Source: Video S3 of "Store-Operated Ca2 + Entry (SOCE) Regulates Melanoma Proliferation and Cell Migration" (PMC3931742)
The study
The authors study store-operated calcium entry, in which emptying of the ER calcium store is sensed by STIM1 and calcium enters through Orai1 channels in the plasma membrane. They reduce STIM1 or Orai1 with lentiviral shRNA, or use an inhibitor, in cultured human melanoma cells and test what this does to the cells.

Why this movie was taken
It is one of three time-lapse recordings of SK-Mel-2 human metastatic melanoma cells used to measure how far individual cells move: control shRNA (Video S1), STIM1 shRNA (Video S2) and Orai1 shRNA (Video S3, this one). Single panel, transmitted light, phase-contrast in appearance, greyscale, no fluorescent marker. Coloured ellipses drawn on the first frame are not explained; they may mark cells chosen for tracking. The methods say frames were digitised at 15-min intervals; the file repeats frames (351, about 83 distinct). Total duration and scale are not given, and no clock or scale bar is visible.

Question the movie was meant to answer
How do melanoma cells carrying Orai1 shRNA move over time, and how far does each cell travel, for comparison with control cells?

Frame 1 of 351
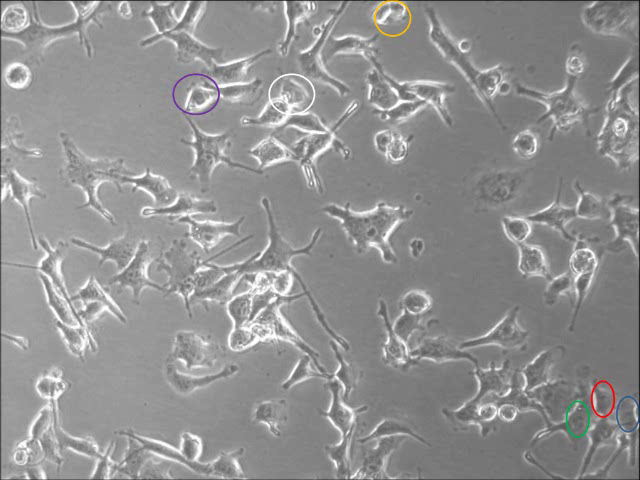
These are human SK-Mel-2 melanoma cells crawling as individuals on a culture surface, with Orai1, the plasma-membrane calcium channel, reduced by shRNA. Normally, when the ER store empties, STIM1 senses the loss and opens Orai1, and the calcium that enters refills the store and signals to the cytoplasm. In other migrating cells this entry helps adhesions turn over and myosin contract, so that the cell can extend its front, grip, pull and release its rear. The movie asks how far cells travel with this route weakened; knockdown itself is not visible here.

The cells are attached and subconfluent, with open substrate to move into. Many are spindle-shaped or stellate, and several pull out two to four long processes with club-like tips, while their concave edges between anchor points suggest contractile tension. A few lie broad and flat, such as the isolated polygonal cell near the centre, and others contact or overlap in clusters that may hinder movement. Scattered round cells, thick enough to give bright phase halos, could be entering mitosis, poorly attached or dying; the touching round pair may be recent daughters. Multiple competing processes could mean weak polarity or slow rear release, but shape in one frame cannot establish speed.

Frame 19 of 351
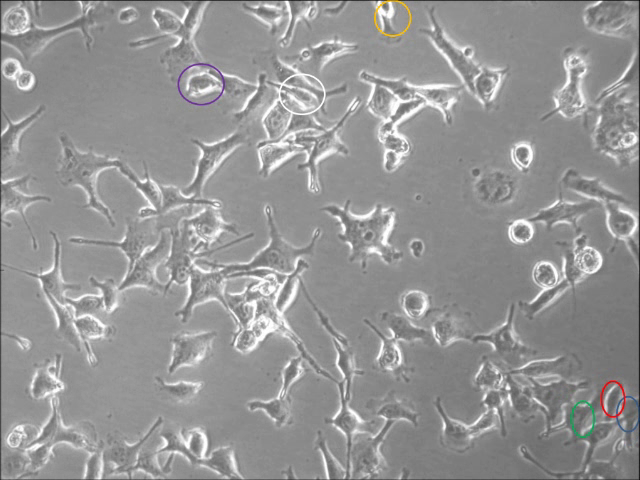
The melanoma cells are remodelling their shape actively, but many gain little ground. The isolated polygonal cell reworks its edges while staying almost in place, and the large branched cell by the central cluster keeps its long arms. Elsewhere retraction works: the long spindle cell at the top pulls in its trailing process, and the stellate cell at upper right withdraws its long arm and becomes compact. Actomyosin contraction and adhesion release are therefore not abolished, whatever Orai1 remains. Without the control movie, slow travel cannot be attributed to the knockdown.

The cells also keep cycling: the round cell at the upper left edge becomes two smaller round cells, so it was mitotic. Two neighbours at right round up in succession, probably to divide, though detachment or death remains possible. A lone round cell extends a thin process, then loses it, without spreading.

The ellipses persist and shift with their cells, supporting their use as tracking marks; the marked cells have moved roughly a cell width or less.

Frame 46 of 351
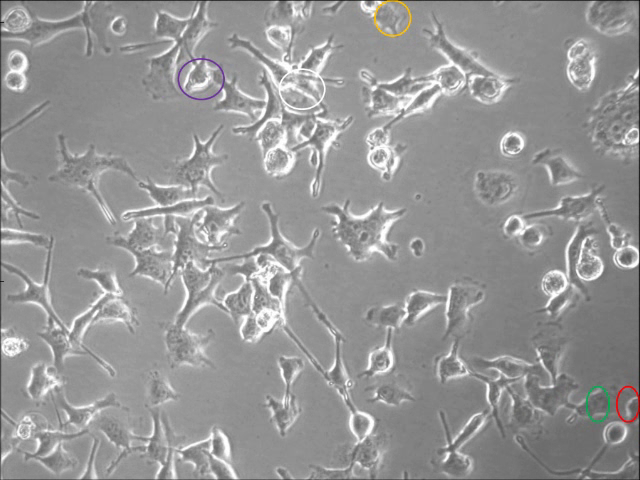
The cells now change most through mitosis and loss of adhesion, while net travel stays small. One round cell below the isolated flat cell at right pinches in the middle, elongates and ends as two small cells, confirming cytokinesis. In other cell types store-operated entry is suppressed in mitosis, so division despite Orai1 knockdown is not surprising.

Rounding is not always productive so far. The two neighbours below this division remain round, one with an irregular, lobed outline; delayed mitosis, poor attachment or death are all possible. A spindle cell at the right edge rounds up beside a beaded strand, probably a retraction fibre, and the compact cell at upper right loses its last process. Another round cell has apparently reattached, since three spread cells now stand where it and two flat neighbours were.

The isolated polygonal cell still reshapes without relocating. One marked cell's ellipse disappears at the right border, probably because it left the field, which would truncate its track.

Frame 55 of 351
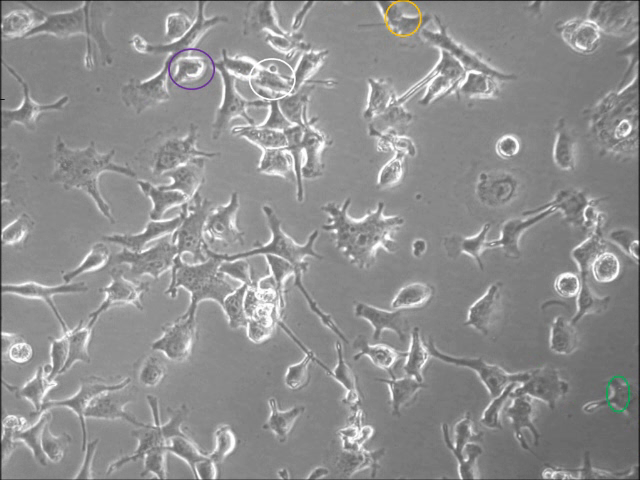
The melanoma cells look far more changed here than in earlier steps, mainly because several rounded cells have regained adhesion. This image is shown out of sequence: its content belongs about three recorded images after the last one, so the jump is several ordinary steps of remodelling, not a burst of speed. Two rounded cells in the upper central cluster give way to flat, angular cells, and spread, branched cells now lie where the newly divided pair at right had been, probably the daughters. Integrin adhesion and actin-driven spreading therefore still work after rounding, whatever Orai1 remains. Two round cells lower at right and the lone round cell stay unspread, while the teardrop cell on the long strand is replaced by a lobed, refractile clump, possibly blebbing, dying or dividing.

Motility is uneven. The isolated polygonal cell grows more short spikes without leaving its place, suggesting protrusion without dominant polarity. The marked cell near the right border moves away from its neighbours, trailing a thin club-tipped process. Surviving marks shift by about a cell width or less over those steps, and the outermost is gone.

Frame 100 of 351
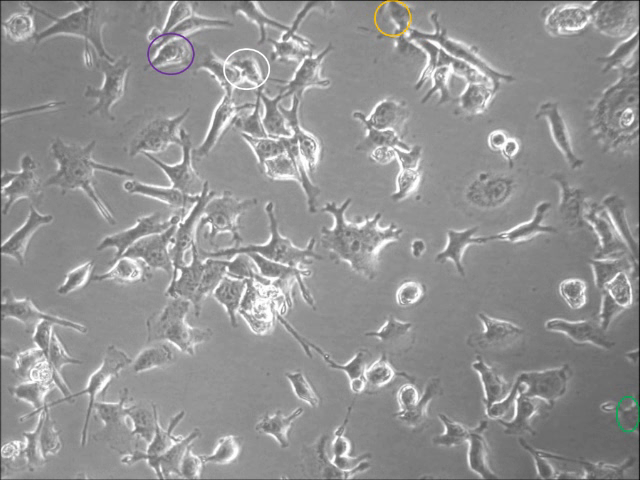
The melanoma cells keep dividing and remodelling, and the two marked cells in the upper left group move outward by a little over half an ellipse width, nearly one cell body. Playback jumps back and forth because images are out of order: the one at frame 55 belongs after the next two, and the two just before frame 100 are swapped. The apparent reversals are therefore not oscillating motility.

In the right order, the lone round cell first constricts into two lobes and then stands as two touching round bodies, so this is probably cytokinesis, although their unequal size leaves blebbing possible. The lobed clump suspected of dying becomes two smooth, closely apposed bodies and then smooth and spread cells, more consistent with division. The oval cell right of centre rounds up, perhaps for mitosis.

Rear retraction continues: the branched cell beside the central cluster pulls in its long arm, so contraction and adhesion release persist, yet its body hardly moves. The isolated polygonal cell again reshapes in place. Attribution to Orai1 loss still requires the control.

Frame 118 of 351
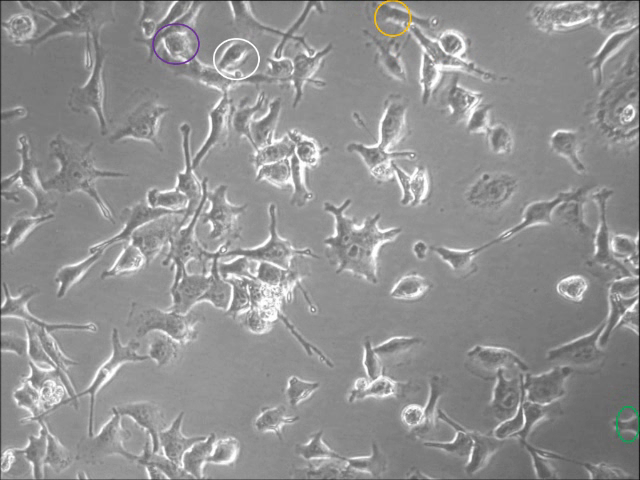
The melanoma cells regain adhesion and rearrange their contacts more than they relocate. The two unequal round bodies at right give way to flatter cells, first one and then the other, so late cytokinesis followed by daughter spreading now looks likelier than blebbing or death. The rounded cell below and right of the polygonal cell becomes a teardrop and then a single spindle. If this is true forward order, it respread without dividing, which weakens my mitosis suggestion for it. A new round cell appears on the branched cluster at upper right, perhaps entering mitosis.

Contraction and release remain effective. The upper central cluster's long process reaches toward the polygonal cell, then pulls back to a stump. At right, a bipolar cell moves away from its partner while a thin tether stretches between them, probably because one adhesion releases slowly.

The polygonal cell withdraws its lower margin between anchored spikes but stays in place. The marked cells move less than a cell width.

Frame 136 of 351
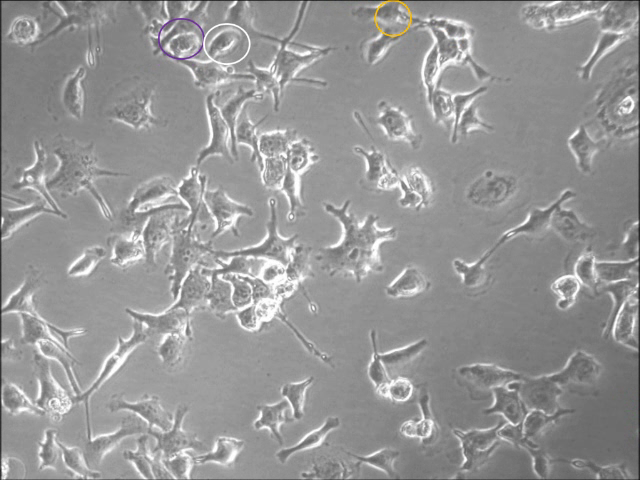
Contacts and adhesions break locally, but the released melanoma cells mostly contract instead of travelling on. In the group above the isolated polygonal cell, an elongated cell first stretches a thin process toward its upper neighbour, then lets go of the cells at both ends and compacts. A club-tipped strand beside it stays put, probably membrane still gripping the substrate. The polygonal cell swaps lower spikes for a broad, ragged margin yet stays in place, so it still protrudes without net travel.

At right, the tethered bipolar cell draws in its outer process and edges back toward its partner. This weakens my reading of separation: the link has not released.

The round cell on the upper-right cluster respreads, and a round cell at lower right ends as two small bodies, probably dividing. Another round cell grows a small bud, perhaps a bleb.

The remaining marked cells shift by less than a cell width; the right-border mark disappears, so that track may be truncated.

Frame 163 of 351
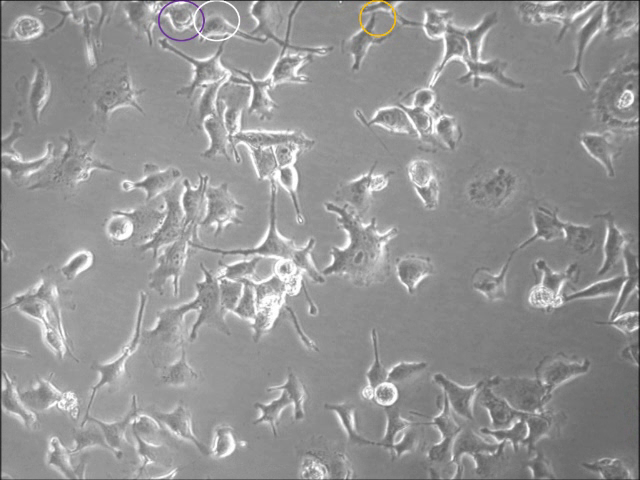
The melanoma cells exchange contacts by extending and pulling over about a cell length, more than they migrate freely. Two cells at the lower end of the upper-right cluster work downward and join the previously isolated cell below, while a process still ties them to their old neighbours. The branched cell by the central cluster lengthens its upward process until it meets the group above. Protrusion and contraction thus persist, yet the polygonal cell again reshapes in place.

At right, the bipolar pair's link thins almost to nothing, then thickens again, suggesting a persistent tether under varying tension.

The lower pair of small bodies gives way to spread cells, supporting division. The spindle nearby shortens into an oval and then stretches out again undivided, while two cells left of the central cluster round up, perhaps for mitosis. The budded cell at right turns granular and lobed, making blebbing or death likelier.

The three remaining marks shift roughly half a cell width or more. The two in the upper left group reach the top border, where the leftmost cell is already cut by the edge, so its travel is now only a minimum.

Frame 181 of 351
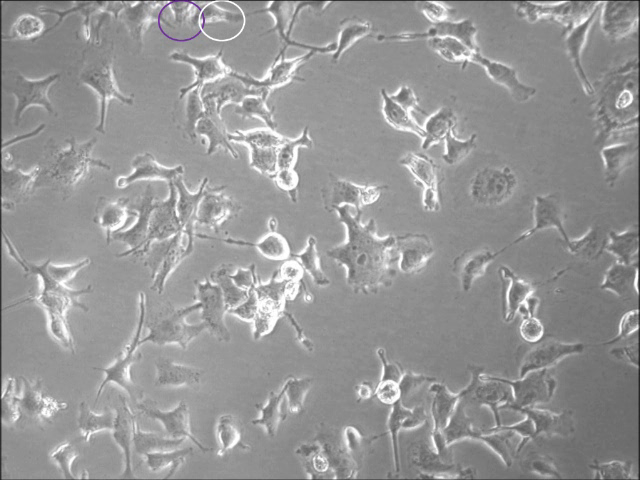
The melanoma cells contract, round up and spread again while keeping their attachments. The branched cell beside the central cluster pulls in its long upward process and ends as a bright, rounded drop still held by a thin side process. Strong contraction and partial adhesion release therefore persist; mitotic entry is possible but unproven. The lowest cell of the group above also loses its tail and rounds.

Lamellipodia still drive short displacements: the teardrop cell beside the polygonal cell spreads a broad fan and closes the gap until they touch, and the outer cell of the bipolar pair leads with a crescent-shaped front, stretching but not breaking its tether.

The two rounded cells left of the central cluster respread without clear daughters, weakening my mitosis suggestion. The lobed cell at right becomes smooth and round, which weakens blebbing death; the lower round cell has not divided.

The marked cells are crossing the top border. One mark disappears there; the other two stay pinned against the edge while the cell under the leftmost slides out of view and its neighbour flattens along the border. Their still marks therefore do not mean still cells.

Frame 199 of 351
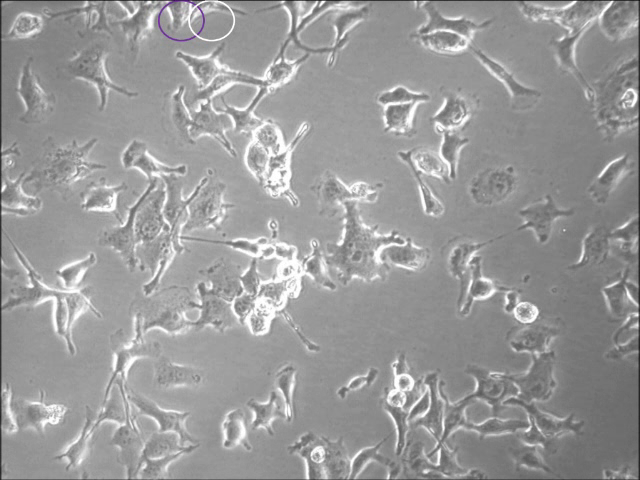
The melanoma cells complete division and regain adhesion. The large round cell at the lower centre pinches into two irregular bodies that become smooth, touching daughters, so its rounding was mitotic. A small round body beside it spreads into a free spindle, and a rounded cell left of the central cluster flattens again. The drop-shaped cell by the central cluster stays round, then elongates into a beaded row along its old side process. Cytokinesis along a retained adhesion is possible, but so is blebbing or uneven respreading.

Contacts remain dynamic. In the bipolar pair, the crescent-fronted cell meets a process from the triangular cell below, while its partner loses its link on the far side and becomes stellate; the thin tether between the two persists. The fan-shaped cell narrows, then presses against the polygonal cell, which still stays in place.

The two remaining marks sit fixed at the top border with little but cell margins under them, so they no longer report movement. Protrusion and contraction still work, but whether Orai1 loss alters travel needs the control.

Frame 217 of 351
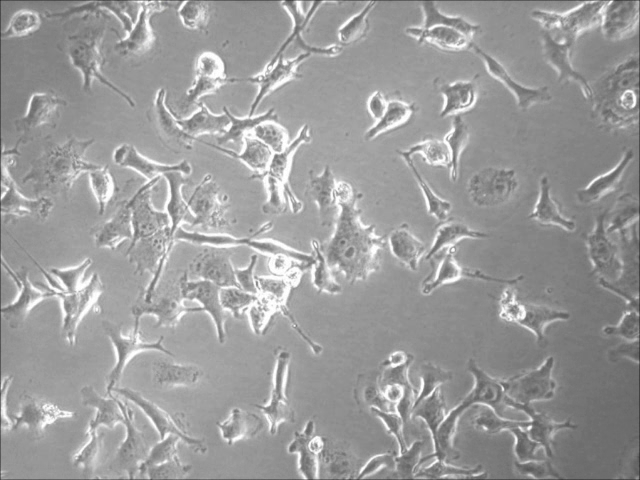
The melanoma cells release contacts that had held for much of the movie. The fan-shaped cell first narrows to a stalk against the polygonal cell, then lets go and moves about half to one cell width toward the bipolar pair. That pair's long tether is also gone by the end: the crescent-fronted cell keeps only a short process and its partner becomes a compact triangle, so adhesion release was slow but not blocked. The polygonal cell again stays in place.

The beaded row beside the central cluster smooths into long, slender bodies, perhaps two end to end. Respreading, possibly after division, now fits better than blebbing death. A lobed cell in the upper central cluster also flattens, while a cell above it rounds up, perhaps for mitosis. The smooth round cell at right becomes granular and lobed again, so my earlier doubt about blebbing or death was premature.

Both remaining marks disappear at the top border, where they had been pinned while their cells crossed or hugged it. A rounded cell stands at the edge close by, but whether it is one of the marked cells cannot be told.

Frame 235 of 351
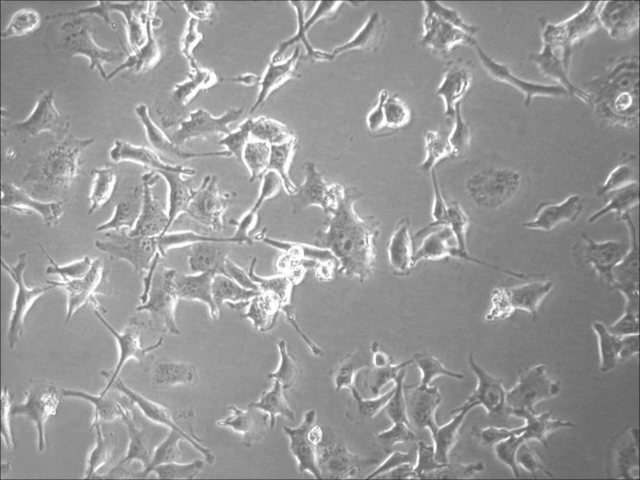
The melanoma cells release some old contacts while protrusion and traction carry others into new ones. From the lower end of the upper central cluster, a cell sends a broad front downward, then draws into a narrow-waisted spindle that reaches the slender cells below, its rear still attached. It advances about a cell length without freeing itself. The slender bodies beneath thin to a fine link and end separated, strengthening the view that they are two cells, perhaps daughters.

Right of the polygonal cell, a slender cell hanging from the group above reaches down to the group beside the formerly fan-shaped cell, and its rear is drawn into a thin strand that still ties it to the cell it came from. The formerly fan-shaped cell narrows, keeping the ground it gained, and contacts its neighbour. The polygonal cell again only reshapes its margin.

The rounded cell above the upper central cluster elongates into an irregular strand without clear daughters, weakening my mitosis suggestion. A round cell in the lower cluster gives way to spread cells, whereas the small cell between the central cluster and the polygonal cell rounds up. The granular cell at right stays lobed, keeping blebbing or death possible.

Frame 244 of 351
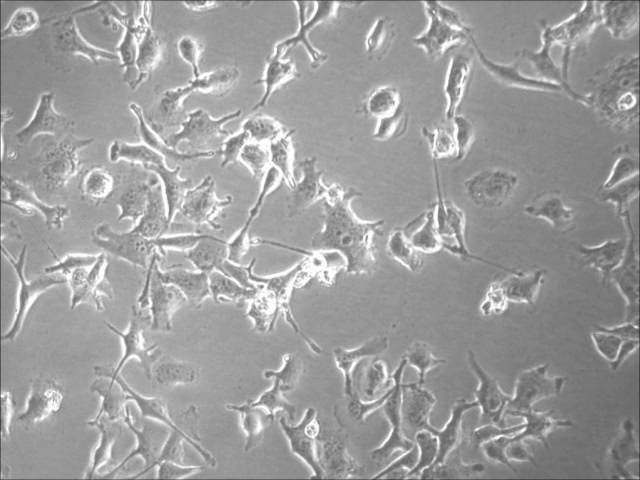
The melanoma cells are pulling in long processes, and adhesions that resist release are being drawn into thin strands. Beside the polygonal cell, a slender cell collapses into a compact body against it, leaving a fine straight strand to its old anchor: its contents withdrew before that adhesion let go, probably by actomyosin contraction. The narrow-waisted spindle stretches further, its lower end spreading onto the cells below while its rear still holds, so traction again outpaces rear release.

Elsewhere release succeeds. An elongated cell at the top leaves its branched neighbours and becomes a free oval, and the bipolar cell at right shortens into a ragged, compact form with little displacement. In the upper left group, the irregular strand gives way to a stalked drop and flatter cells, consistent with renewed spreading.

The oval cell left of the central cluster rounds up, perhaps for mitosis. The polygonal cell sharpens a side spike but stays in place. Because these shapes change abruptly, their speed remains uncertain.

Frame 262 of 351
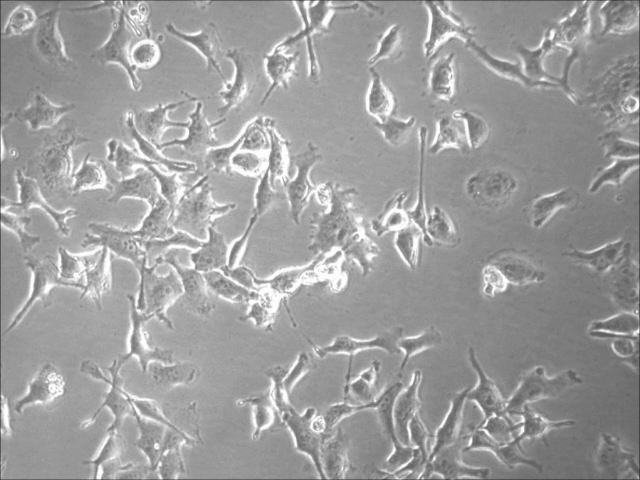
The melanoma cells are now releasing some of the adhesions that had held as thin strands, while others spread and bridge gaps between clusters. The straight strand left beside the polygonal cell is gone by the end, so that anchor was slow to release, not permanent. The group right of the polygonal cell also loses its link to the flat cell beside the lobed clump, and its upward process detaches from the cells above, becoming a club-tipped arm. The narrow-waisted spindle still holds at its rear.

At the top of the lower cluster, a cell stretches sideways until it meets the central cluster's thinning process, and its neighbour advances with a broad front, still tied behind by a tail. Protrusion thus again outpaces rear release.

The round cell left of the central cluster respreads as one angular cell, weakening my mitosis suggestion. A new smooth, round cell at upper left may be entering mitosis. The polygonal cell extends a ragged lower margin but stays in place.

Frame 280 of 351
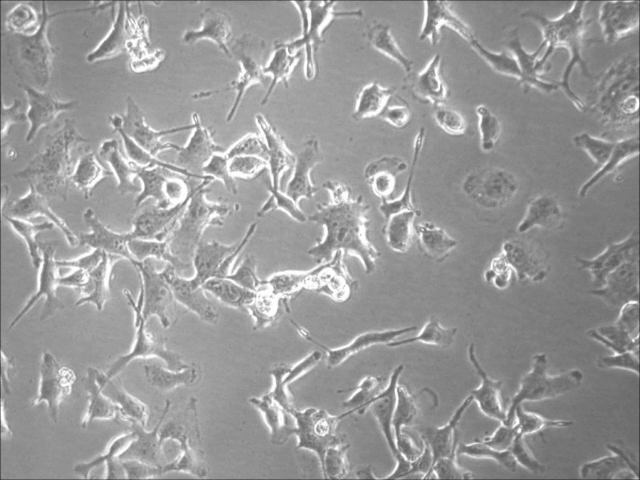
The melanoma cells are resolving several stretched connections, and the freed parts shorten or spread locally. The narrow-waisted spindle below the upper central cluster first thins further, then parts: one portion stays with that cluster and the other shortens toward the slender cells below. My reading of one cell held by its rear may be wrong, since two connected cells would separate in the same way. The cell bridging toward the lower cluster loses its downward links and becomes a long spindle.

Beside the polygonal cell, a ring-like cell draws away and spreads a crescent lamella, while the long arm thins with its tip still anchored. Above, a paired cell leaves its partner and moves toward the cell above it, becoming oval. The polygonal cell withdraws its ragged lower margin into concave edges between spikes, but stays in place.

The smooth round cell at upper left becomes abruptly lobed, which fits division or blebbing death. Another cell within the central cluster rounds up, perhaps for mitosis.

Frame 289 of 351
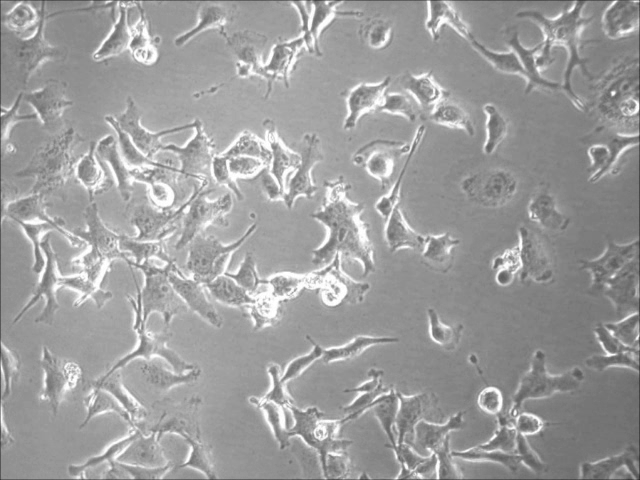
The melanoma cells split between rounding up and respreading. In the lower right cluster, a cell with a long upward process becomes a smooth sphere, leaving a fine strand with a bulb at its old anchor. A neighbour also rounds, as does the free teardrop cell at the top. All three could be entering mitosis, but no division is visible and earlier rounded cells have respread undivided.

Elsewhere adhesion strengthens. The four compact cells above the ring-like cell turn angular and draw into a close chain, and the ring-like cell flattens, its lamella stretched between two anchor points. The end cell of the long spindle pair lets go and becomes a free, blunt-tailed cell, so release again succeeds. The long arm beside the polygonal cell remains anchored, while the polygonal cell narrows in place.

The lobed cell at upper left gives way to a smooth round body beside an elongated cell, making blebbing death less likely. These shapes change abruptly, so no speed follows.

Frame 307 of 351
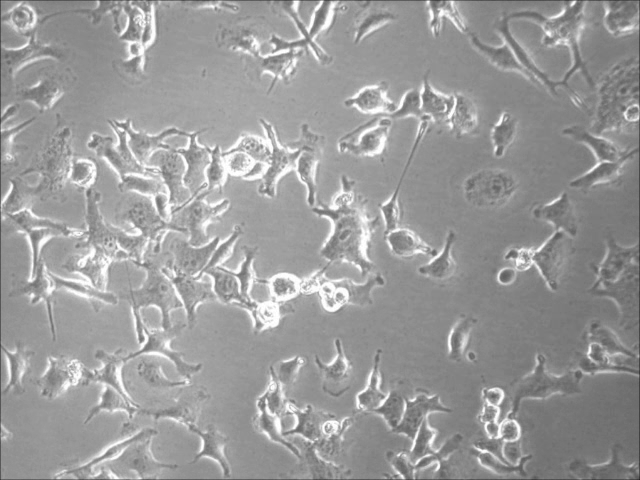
The melanoma cells resolve some earlier rounding through probable division and some through respreading. In the lower right cluster, the upper of two smooth spheres gives way to a short stack of smaller, unequal round bodies, so it probably divided, although no pinching was seen; the lower sphere stays single and nearly as large as before. The strand to the upper sphere's old anchor is gone, but its bulb remains. The rounded cell at the top flattens into a single crescent, weakening my mitosis suggestion for it; the bright round cell in the central cluster becomes lobed, then gives way to flatter cells. A new sphere forms in the bright chain below the polygonal cell.

Contraction and release continue. The right spindle of the lower pair retracts, spreads a fan, then becomes a free teardrop. The ragged cell near the long arm narrows and appears to leave its neighbour, while the arm persists. The ring-like cell reaches the chain above. A process from the upper central cluster meets the polygonal cell's side spike, giving it a new contact without net travel.

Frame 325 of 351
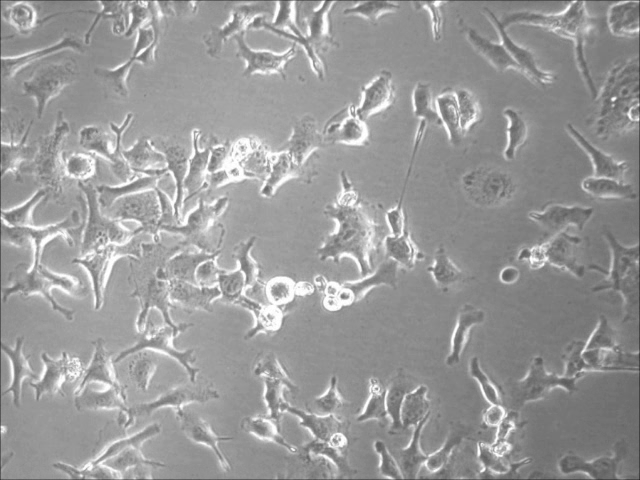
The melanoma cells are dissolving recent contacts while some rounded cells go back to spreading. The process from the upper central cluster withdraws from the polygonal cell, whose side spike also shortens, so that contact was brief; the cluster's end cell then spreads a thin lamella toward the ring-like cell. The polygonal cell carves deeper concave edges between anchored spikes without relocating, which suggests contraction against adhesions that hold.

The close chain above breaks into a single cell, a touching pair and an outer cell that remains against the ring-like cell. The long arm still reaches up to that chain while the cell at its base changes shape.

In the lower right cluster, the round bodies give way to a spindle, one remaining sphere and irregular, spreading cells, which fits division of at least one of the two original spheres. The sphere in the upper central cluster becomes several bright lobes, through division or blebbing. Below the polygonal cell, the large sphere stays undivided beside several small round bodies, so division, poor adhesion and death all remain possible there.

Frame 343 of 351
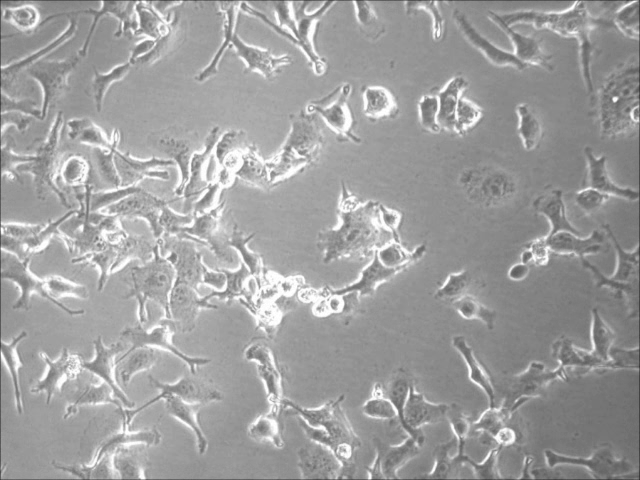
The melanoma cells release two long-held links, and the freed cells compact. The long strand beside the polygonal cell persists through most of the interval, then is gone: the cell at its upper end joins the touching pair, while the cells at its lower end press against the polygonal cell's side. Its history is mixed: it was drawn out between two cells as they separated, its club-shaped tip then came free and held without touching a cell, and it lately touched the cell above. It thus began as an intercellular link and later behaved as a process held by its tip, probably on the substrate. The ring-like cell also parts from its neighbour, which becomes a free, rounded cell. Contraction and slow release still work, whatever Orai1 remains.

Below the polygonal cell, the large sphere stays smooth, then abruptly gives way to a cluster of bright bodies; division or blebbing death could produce this. At right, an elongated free cell shortens and draws up to the small stellate cell, a short real displacement. The polygonal cell refills its concave lower edges but stays in place, again protruding without net travel.

